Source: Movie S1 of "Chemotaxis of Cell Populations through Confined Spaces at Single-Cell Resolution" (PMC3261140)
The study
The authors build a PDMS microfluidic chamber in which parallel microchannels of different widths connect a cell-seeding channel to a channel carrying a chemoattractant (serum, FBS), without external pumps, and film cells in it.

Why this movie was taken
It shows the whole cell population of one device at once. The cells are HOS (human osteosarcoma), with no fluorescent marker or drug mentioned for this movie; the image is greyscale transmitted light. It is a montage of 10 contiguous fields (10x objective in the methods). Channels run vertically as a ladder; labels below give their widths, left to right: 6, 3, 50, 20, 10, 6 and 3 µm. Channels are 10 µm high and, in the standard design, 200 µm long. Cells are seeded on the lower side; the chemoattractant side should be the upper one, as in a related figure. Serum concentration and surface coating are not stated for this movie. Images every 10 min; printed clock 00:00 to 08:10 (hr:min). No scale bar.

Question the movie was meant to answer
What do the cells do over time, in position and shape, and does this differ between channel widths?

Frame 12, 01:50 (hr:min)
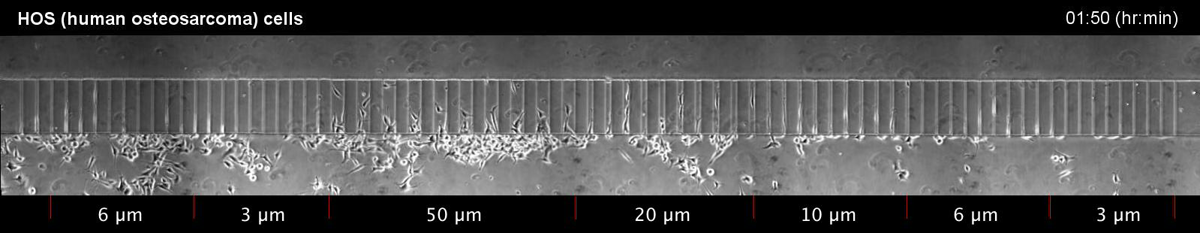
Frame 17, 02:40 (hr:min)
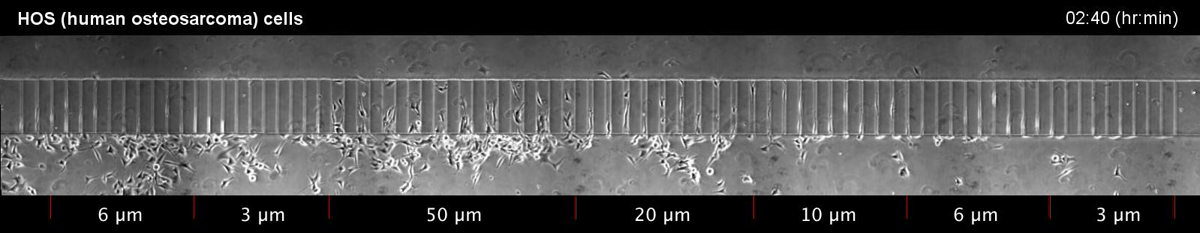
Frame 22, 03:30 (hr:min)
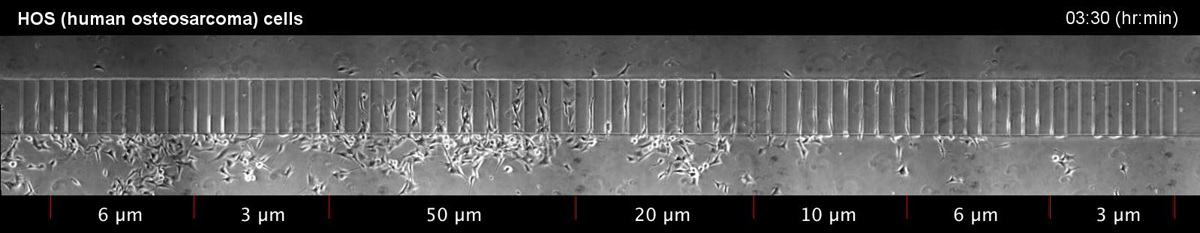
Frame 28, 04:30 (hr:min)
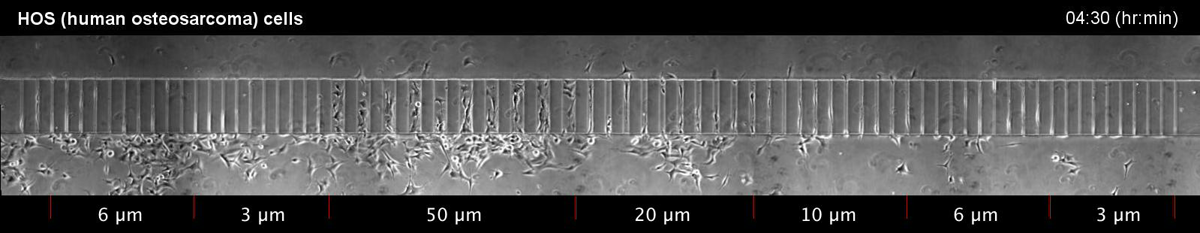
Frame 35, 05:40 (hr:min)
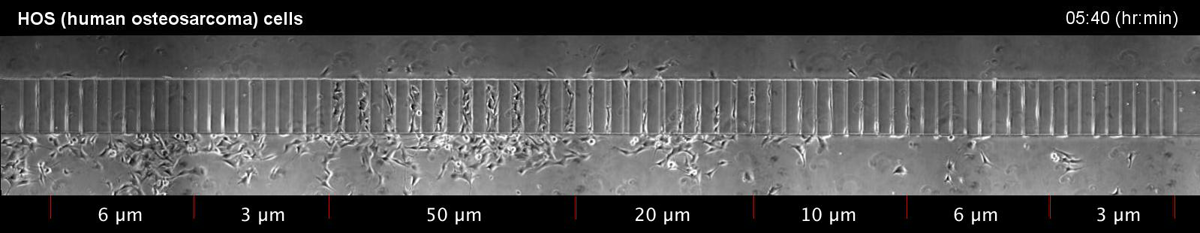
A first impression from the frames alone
A leading cell may act as a cork that stalls the follower until it leaves. Frames: in one channel the follower sits nearly still from about 02:40 to 03:40 while the leader exits (clear by 03:00), then climbs. In another channel a bright cell column stays rooted at the mouth for hours behind a leader that leaves around 04:40-05:20. Its rear frees from the mouth only around 06:00-06:30. A lone cell entering a nearby empty channel after about 04:10 climbs most of the way by itself. Inference: a cell filling a 6 x 10 µm section could block serum diffusion or fluid movement and so remove the follower's cue without touching it. Diffusion over 200 µm should recover within minutes, so the roughly 40 min lag may also include repolarization. Contact inhibition or chance pausing remain possible.

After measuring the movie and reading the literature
Cells pause behind others, but leaders aren't clearly corks
In narrow channels some cancer cells pause behind another cell, but the clearest one climbed while the leader was ahead and paused after it left, and first-entering cells also stall for hours; followers are slower on average, yet too few were filmed to say that the leader causes it.

The idea was that a cell filling a narrow channel acts as a cork: the cell behind loses its serum cue and waits until the leader leaves. Blocking itself cannot be tested in this movie, which has no dye. What can be tested is timing.

Of the two channels named, one has the right order. In the other, the clearest (x=95), the follower climbs at about 56 µm/h while the leader is ahead, almost stops from 02:30 to 03:30 just as the leader leaves and after, and restarts around 03:40. A cork predicts the opposite. At x=66 the leader leaves around 04:50-05:10 and the follower's rear frees at about 05:30-06:00, compatible with a cork, although its front had crept forward for hours.

The claim that lone cells climb freely does not hold in general. Of 30 first entrants in 6 and 10 µm channels, 13 took two hours or more to get about 80 µm in, or never did. One sat at the mouth for five hours and freed itself with nothing ahead (x=861). Followers also stayed stalled in three channels already empty ahead (x=876, 891, 51). Aligned to leader exit, four of five sped up within two hours, but only one of five did so more than shifted alignments would give.

One measurement goes the other way. Seven of eight followers took two hours or more. They passed the entrance at 0.14 per hour while the channel was occupied (3 in 21.0 h), against 0.36 for first entrants (26 in 73.0 h) and 0.30 once it was empty (4 in 13.3 h). The occupied rate was lower than that of first entrants in all nine settings tried, but p ranged from 0.051 to 0.162, and from 0.026 to 0.605 against late first entrants. The fastest cells may simply enter first. Movie S2 gives one compatible pair.

So the reported stalls are real pauses, best explained by cells varying widely in how long they take to enter and pausing on their own; why they do is inferred. A modest delay caused by a cell ahead remains possible, by blockage, contact or crowding. The source paper does not treat it; its Fig 4 shows that many cells fail to enter or exit narrow channels. Obstruction by a first cell is known in neutrophils, and variable entry of single cells is known. Dye on the serum side and many more pairs, matched for entry time, would decide it.

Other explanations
1. Leader partly blocks serum or fluid. For: lower rate in occupied channels (9 of 9 settings), x=66, S2 x=316; physics shown in neutrophils. Against: x=95, stalls after exit in 3 channels, x=769 climbing behind a leader parked near the top. Serum blockage untested. Likelihood about 0.1.
2. Contact or crowding (contact inhibition, or a tail still in the channel) delays followers. For: same rate data; x=799 and x=36 move close together. Against: x=95 stalls with the leader about 100 µm ahead or outside; tails cannot be resolved at 3.7 µm/px. Likelihood about 0.1.
3. Selection: the fastest cells enter first, so followers are slower cells. It explains the rate data without interaction, and is part of the best explanation; only the late-entry match tests it, weakly.
4. Width comparison suggested by the reader: 20 µm kymographs show some cells climbing close behind others (x=625, 662) and some slower second cells (x=680, 716, 734). Seen, not counted, so it decides nothing.
5. Imaging artefact: drift under 1 px, unfrozen frames; does not explain the pauses. Likelihood under 0.05.

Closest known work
Nearest: PMC7220926 (passages opened). A first neutrophil in 3x5 or 5x5 µm channels, not 10x5 µm, alters the gradient and raises hydraulic resistance, biasing the next to the other branch. Same: the cork mechanism. Differs: neutrophils at bifurcations with dye and beads; here HOS cells in straight 6 and 10 µm wide, 10 µm high channels, with no blockage measured. Left as new: only whether a tumour cell ahead slows the one behind, unproven here.
PMC3112217 (passages opened): single cells meeting a narrowing either permeate or turn back, variably within one cell line. Same: the ordinary account. Differs: tapered channels, other cell types, interacting cells excluded.
PMC4794234 (abstract only): leaders deplete attractant and those behind are undirected. PMC3773336 (abstract only): 1D contact-inhibition assay. Neither is tested here.

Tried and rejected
Exit alignment with three thresholds and a shift-null: 1 of 5 stands out. Entrance-delay comparison, run after the first draft, went partly against my reading; kept and reported. Follower separators were drawn by hand from kymographs, so the rates depend on them. Automatic rows of a check with a second cell mixed in (964, 1022, 845, 830) not used. 3 µm channels seen but not counted. Dye blockage, contact and nuclear squeezing cannot be tested. x=36 and 799 have ambiguous identities and were left out of follower counts. Searches found no tumour-cell corking paper among the hits.

